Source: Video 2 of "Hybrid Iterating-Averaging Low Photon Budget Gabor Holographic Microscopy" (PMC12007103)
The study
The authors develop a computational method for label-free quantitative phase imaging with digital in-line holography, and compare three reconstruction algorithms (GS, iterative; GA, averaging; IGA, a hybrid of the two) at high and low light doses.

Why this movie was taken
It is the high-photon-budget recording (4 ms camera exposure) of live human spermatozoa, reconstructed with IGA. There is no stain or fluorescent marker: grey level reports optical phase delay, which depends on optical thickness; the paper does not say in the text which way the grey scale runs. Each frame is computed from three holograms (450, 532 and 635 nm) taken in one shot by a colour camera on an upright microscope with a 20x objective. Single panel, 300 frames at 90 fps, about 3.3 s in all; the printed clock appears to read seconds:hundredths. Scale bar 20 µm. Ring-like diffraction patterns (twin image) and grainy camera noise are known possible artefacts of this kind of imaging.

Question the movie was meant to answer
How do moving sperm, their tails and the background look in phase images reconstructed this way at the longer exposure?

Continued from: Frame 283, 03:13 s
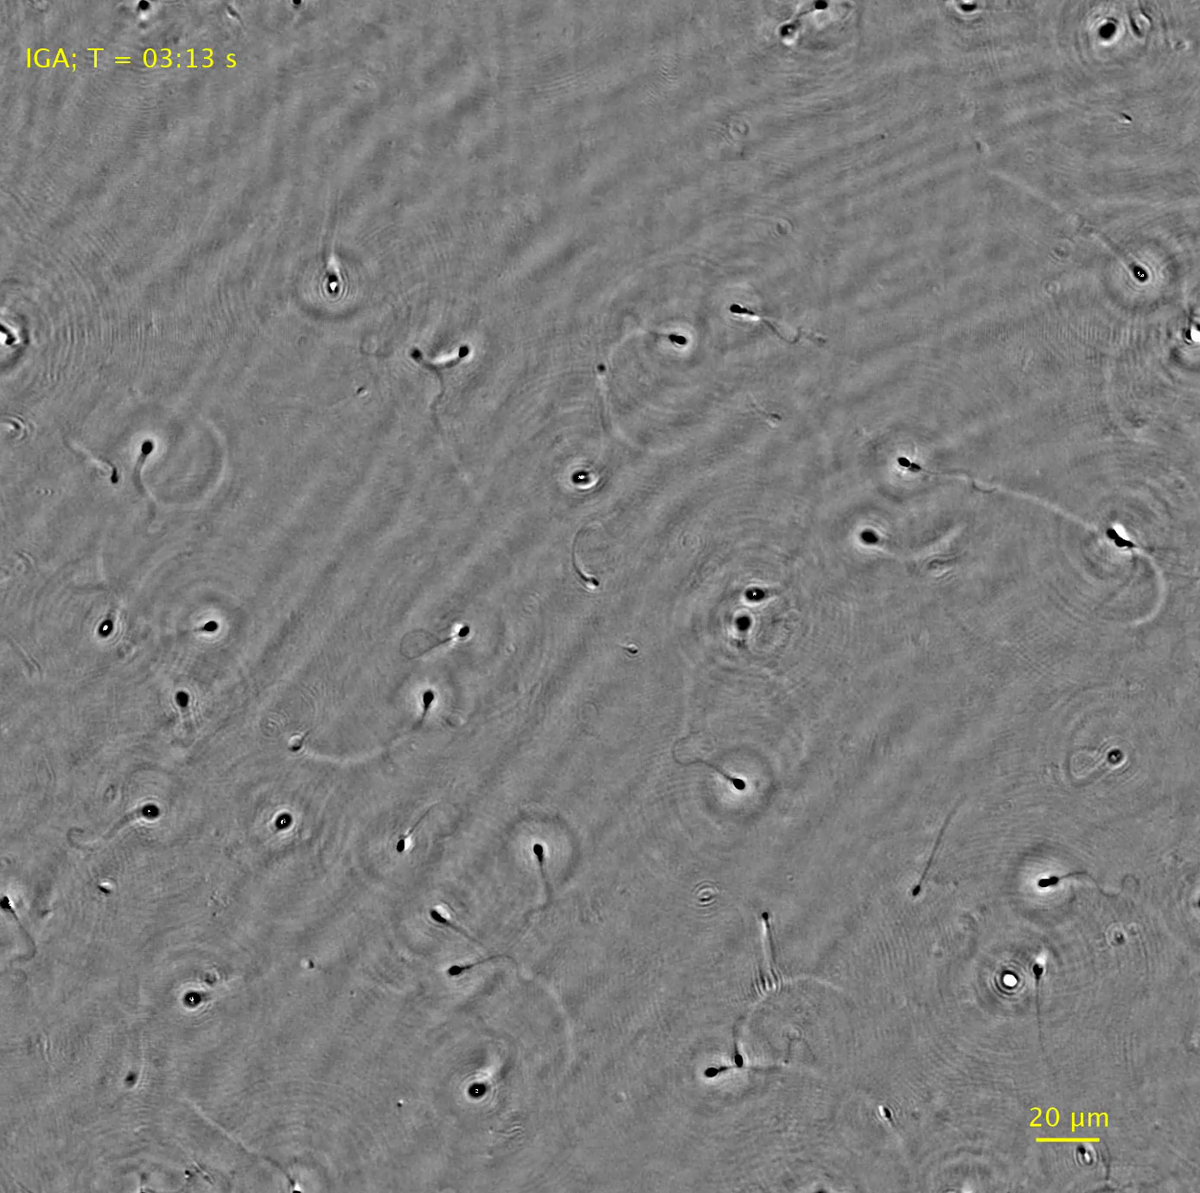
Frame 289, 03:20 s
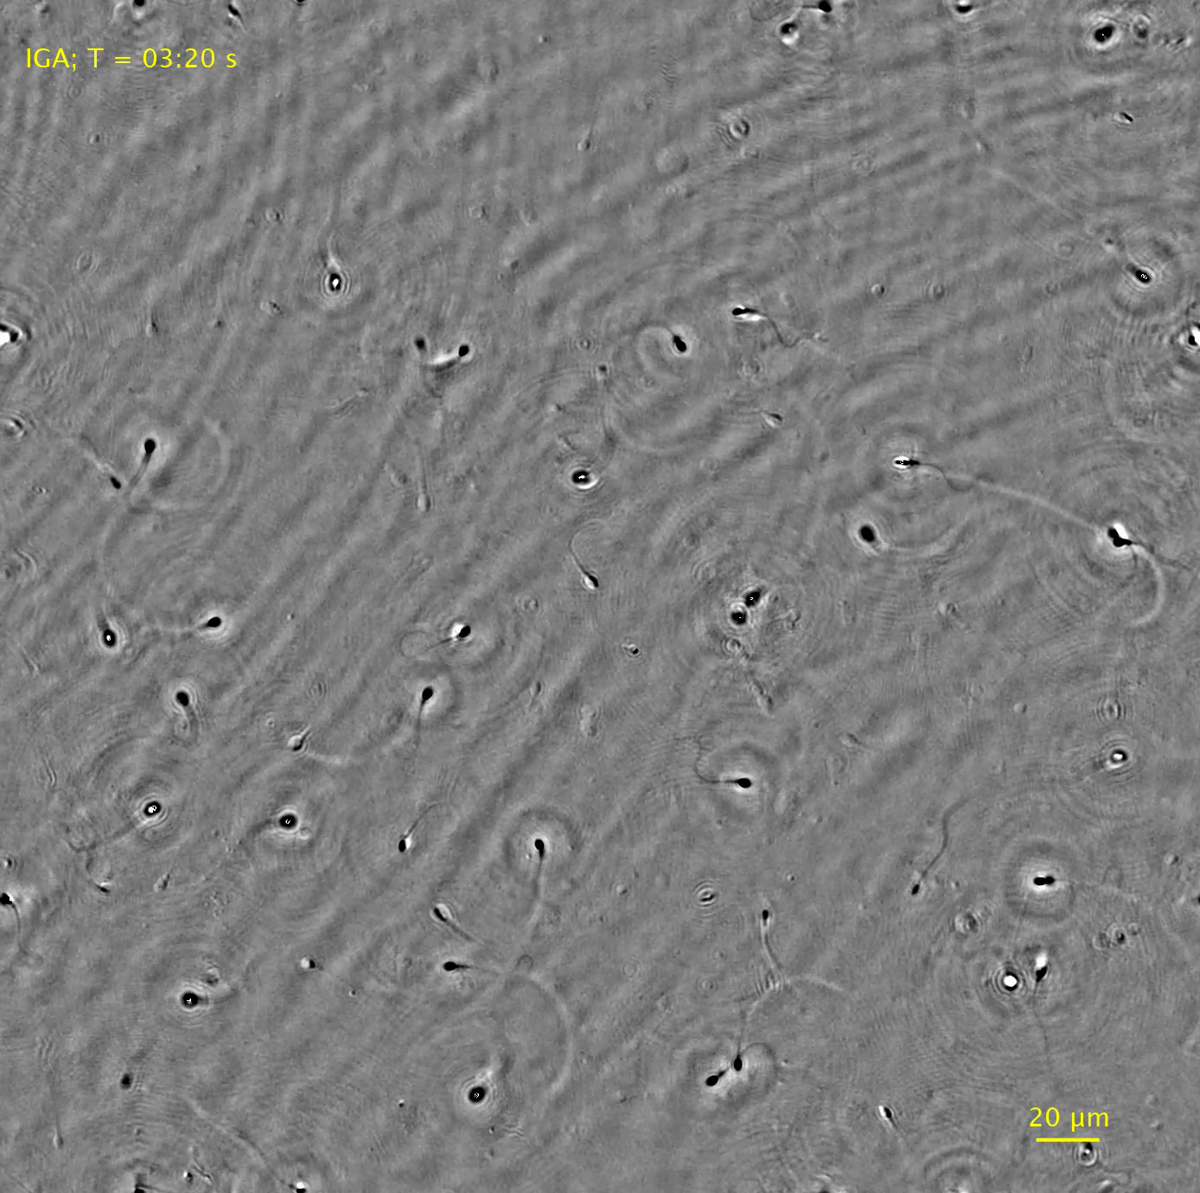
The free swimmers complete another part of the beat, and two now return to head angles they held at 3.08 s. The sperm to the lower right of the C-shaped cell swings anticlockwise back to rightward, with a hook re-formed in its flagellum, while its head moves only about 2 µm. The one above the C-shaped cell tips clockwise to downward-right, as at 2.96 and 3.08 s. These fit cycles of about 0.11-0.12 s (roughly 8-9 Hz), with the head recoiling against tail bends.

The C-shaped cell's flagellum starts to straighten near its fixed head while its distal end hooks over, continuing its slower, roughly 6 Hz beat at an anchored head.

Above right of centre, the tethered roller's head flattens toward a bar again while a deeper wave forms in its flagellum, so rolling has resumed with renewed bending. At the right, another flagellum goes from nearly straight to an S-wave around a still head, again activity without propulsion. Faint tailed forms reappear in place, keeping motionless sperm plausible.

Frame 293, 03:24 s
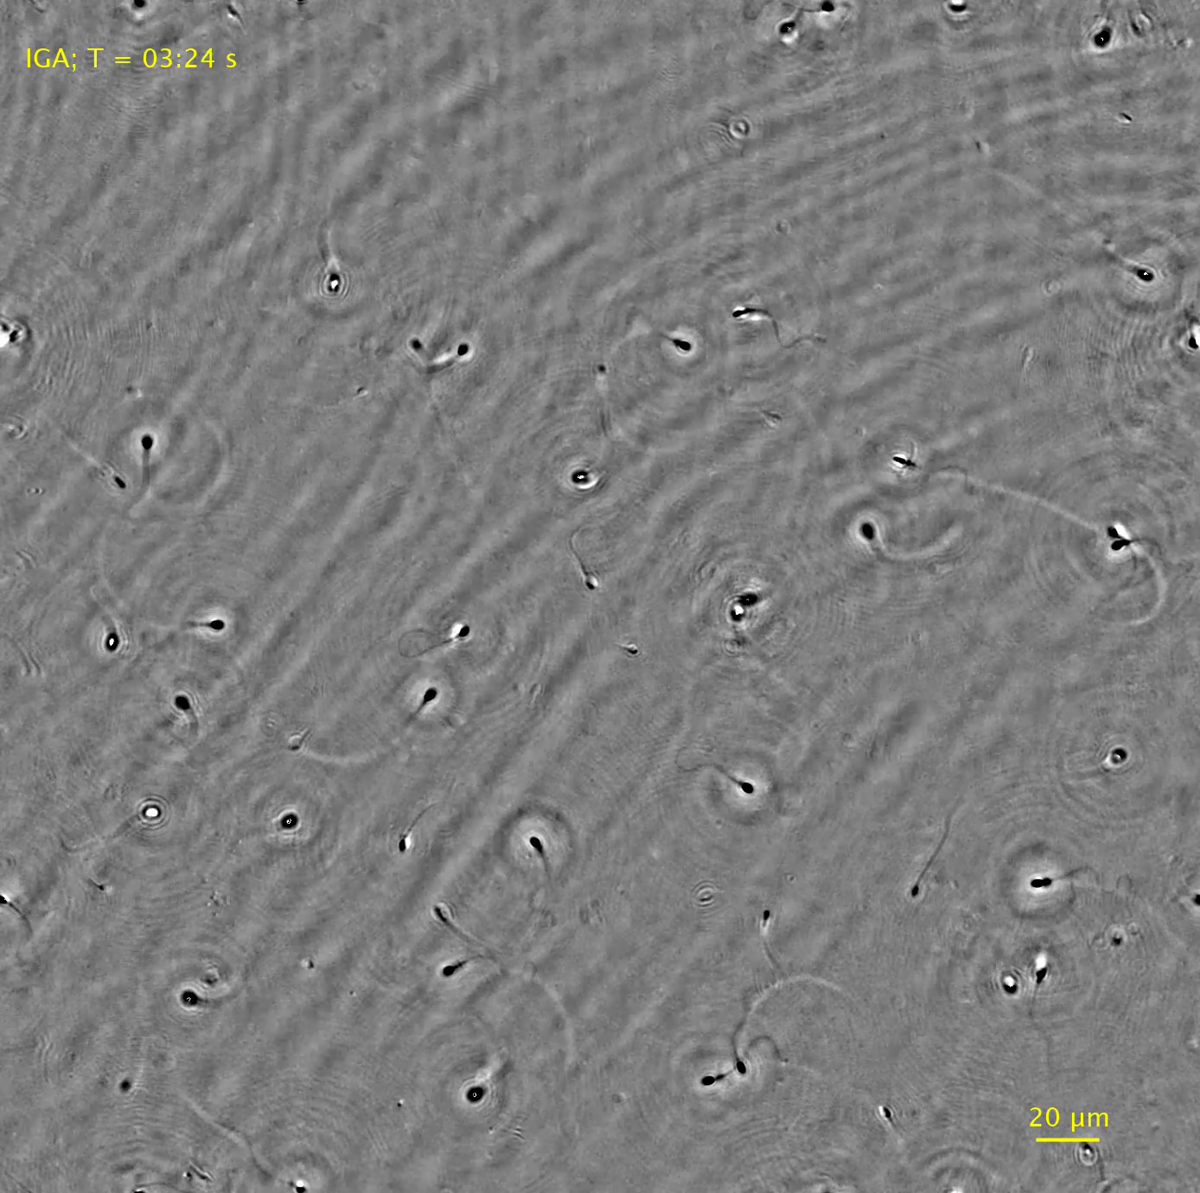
The free swimmers pass through another half-beat, with heads yawing while most advance only about 1-2 µm. The sperm to the lower right of the C-shaped cell swings clockwise from rightward to downward-right, a heading it last held at 3.13 s, so one cycle takes roughly 0.11 s (about 9 Hz), in line with earlier estimates. Its flagellum straightens behind the head, while the remaining bend lies nearer the tip, as a tipward-travelling wave would leave it. The sperm above the C-shaped cell swings the opposite way, so the beats stay unsynchronised.

Right of the C-shaped cell, the two broad-headed swimmers close to about 7 µm and their heads begin to overlap; one turns bright-centred at 3.22-3.23 s, by rolling, a depth change or overlapping diffraction.

At the right, the flagellum that had formed an S-wave returns to nearly straight around a still head: it bends actively but gives almost no thrust.

One ringed head at the lower right darkens while another at the lower left becomes bright-centred. Opposite changes argue against a field-wide reconstruction effect and favour individual rolling or small depth shifts. The C-shaped cell's flagellum straightens fully near its head.

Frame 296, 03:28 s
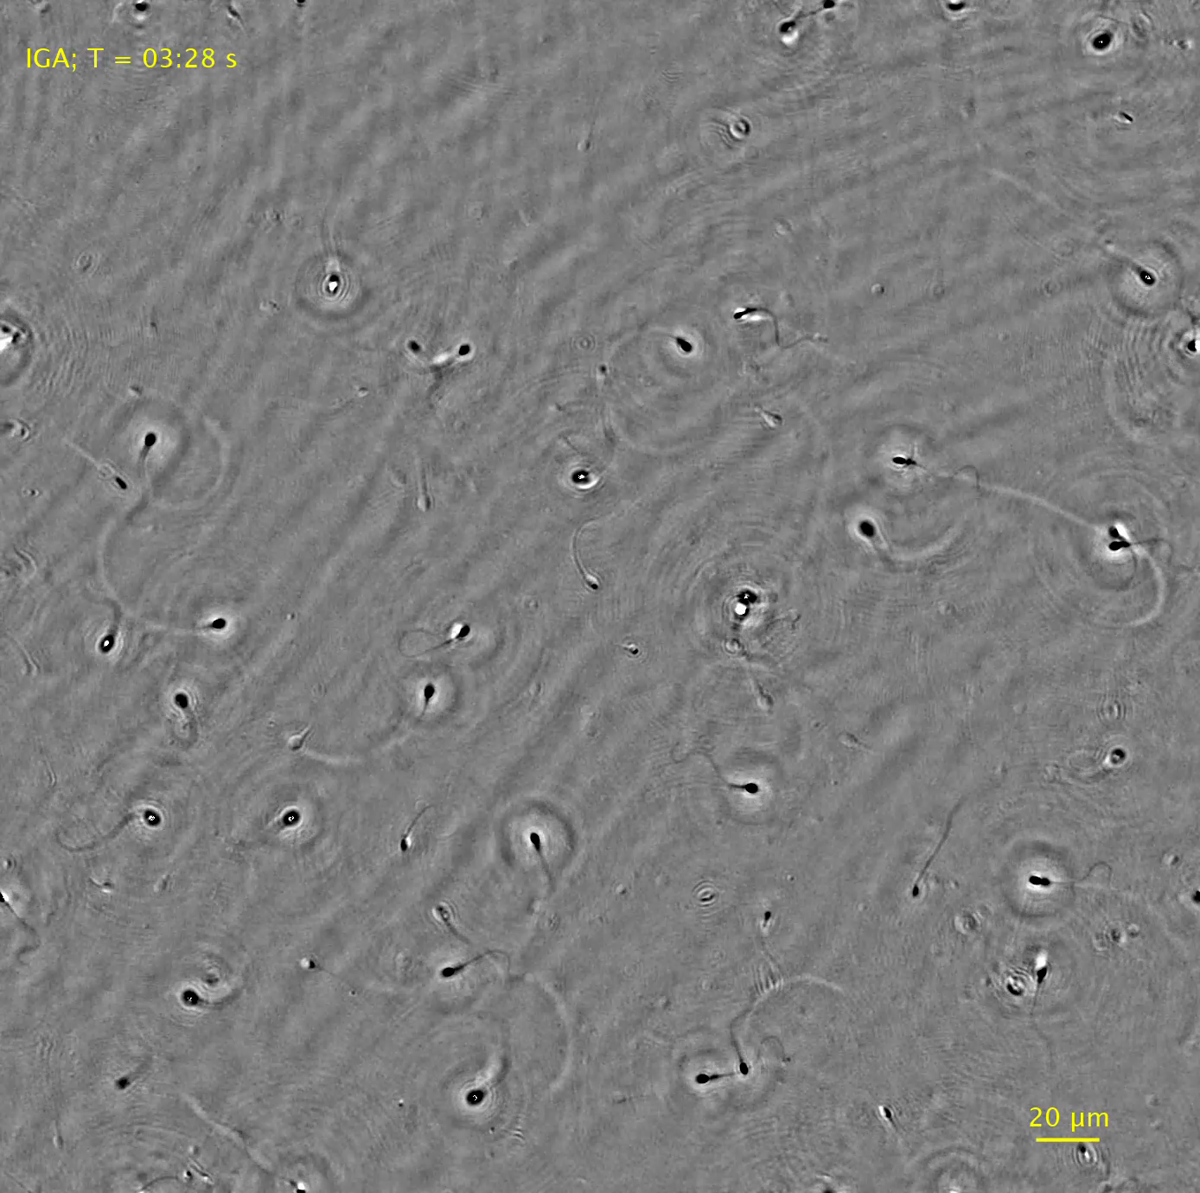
The free swimmers go through another part of a beat, with heads yawing more than they advance (mostly about 1-2 µm). The sperm to the lower right of the C-shaped cell swings anticlockwise from downward-right back to rightward, and its flagellum again bends sharply behind the head. It has now passed this angle in the same direction twice since 3.08 s, putting its beat at about 9-10 Hz. Two other upward-pointing swimmers, one at the left and one below left of the C-shaped cell, yaw in opposite directions, as independent beating predicts.

The lower-left sperm that had turned bright-centred becomes dark and compact again, mainly within one 11 ms step, favouring head rolling over slow depth drift, although reconstruction may sharpen the switch.

Right of the C-shaped cell, the two converging sperm now overlap at the heads, one still bright-centred; whether they touch or lie at different depths cannot be told.

The C-shaped cell's flagellum begins to curve again behind its fixed head, the next stroke of its regular beat. Faint tailed forms reappear in place, still plausibly motionless sperm.

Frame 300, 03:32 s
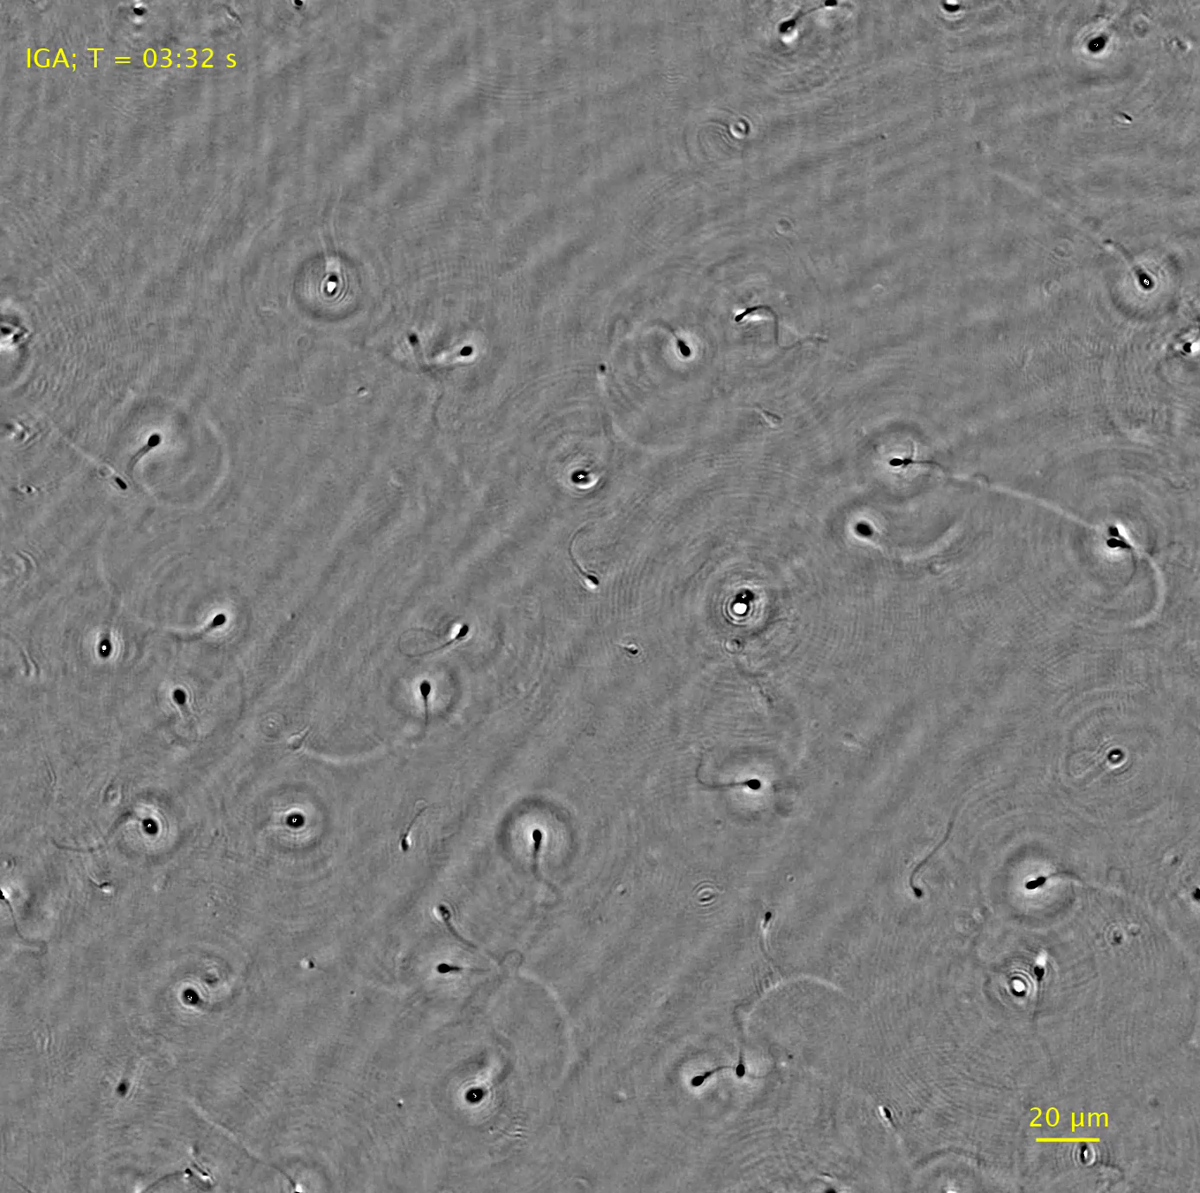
The free swimmers are caught once more within a beat, with heads yawing while most advance only about 1-2 µm. In the sperm to the lower right of the C-shaped cell, the flagellum straightens behind the head while a sharp bend appears farther along it, as tipward travel of a dynein-driven bend would produce. Its head swings on to its most anticlockwise angle at about 3.30 s and has begun to swing back. Successive extremes at 3.08, 3.19 and 3.30 s put its beat at about 9 Hz.

The sperm above the C-shaped cell tips clockwise, while at the lower right the leftward swimmer swings anticlockwise to downward-left, so beats remain independent. The two upward-pointing swimmers again yaw oppositely.

Right of the C-shaped cell, the two converged sperm still overlap. At the far right, the slowed swimmer lies about 3 µm from the stationary head it approached, both side by side with a flagellum still bending, so it may be held there.

At the right, the stationary sperm's flagellum goes from nearly straight back to an S-wave, about 0.12 s after its last one, suggesting repeated beating near 8 Hz with little thrust. The C-shaped cell's flagellum reaches full curvature near its fixed head, still beating as the recording ends.

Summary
These human sperm are driven by flagellar bends, known to be powered by dynein sliding of axonemal microtubules. Bends shift toward the tail tip and heads recoil, best seen between 2.69 and 3.32 s. In stretches without missing frames (0-0.67 and 2.83-3.32 s) free swimmers beat at roughly 4-11 Hz, typically 7, and mostly make 12-30 µm/s. All cells jump together at several moments between (clearest 0.84, 1.53, 1.9, 2.68 and 2.81 s), so frames are probably missing and clock-based rates there are too high. Turning is persistent and cell-specific. From 0 to 3.32 s, one sperm below the C-shaped cell swam almost a full anticlockwise loop about 40 µm wide, finishing roughly 14 µm from its start; another, above it, made about two-thirds of a clockwise circle; a third swam nearly straight. Neighbours beat out of step.

Other sperm bent their flagella around almost fixed heads, probably because they were attached. The C-shaped cell beat at about 6 Hz throughout and a loop-tailed one at 4-5 Hz, while the looped cell took about a second per cycle. Two close encounters (1.27-1.69 and 2.96 s) ended without sticking. A swimmer at the far right slowed and stayed beside a stationary head (2.1-3.32 s), and two broad-headed swimmers converged until their heads overlapped (3.22-3.32 s). The pale arcs coincide with tracked paths, so they are path residues of background removal.

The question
Largely answered. Sperm heads are detected reliably, dark or ringed according to depth, orientation and probably reconstruction. Flagella are traceable along much of their length when near focus (0, 2.11 s), well enough to follow bends; elsewhere only the part near the head shows. The background is fairly even at 0 and 2.11 s apart from rings and pale tracks, but diagonal bands surge briefly, most at 3.07-3.16 s. At 3.09 s several flagella faded and at 3.10 s returned in place, so weak phase signals suffer first. The GS and GA versions of this recording show the same bands at the same moments, so they probably come from the recording rather than IGA. In the same versions, IGA has less fine grain than GS and much weaker rings around heads than GA. The 0.3 ms IGA movie, of other cells, is several times grainier, with horizontal streaks. Display scaling is not stated, so these comparisons are relative.

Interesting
1. *Neighbouring sperm circle in opposite senses.* All eight broad, probably defocused heads turned clockwise, while nine of twelve compact-headed turners went anticlockwise, so depth may matter, perhaps through opposite chamber walls. The three compact clockwise cells need another cause, such as beat asymmetry or which face lies upward, which sets circling sense in non-rolling mouse sperm (PMC4354980). The turning is certain, the cause is not. Tracking depth and roll in chambers of different heights, with and without calcium manipulation, could separate these.

2. *A tethered sperm appears to roll back and forth.* Its head switched between bar-like and compact around 1.9, 2.5, 2.63 and 3.2 s with little travel, perhaps because out-of-plane beating twists it against its attachment. Moderately sure; tilt or depth change could mimic this. Refocusing through depth or imaging from two angles would test it.

3. *Motionless sperm may be hidden.* Faint tailed forms sit in fixed places at 0-0.4 s and return after about 2.5 s with reversed contrast, as incompletely subtracted stationary objects would; some may be immotile cells. Moderate confidence. Raw holograms reconstructed without background removal, plus a viability stain, would show whether motile fractions are overestimated.

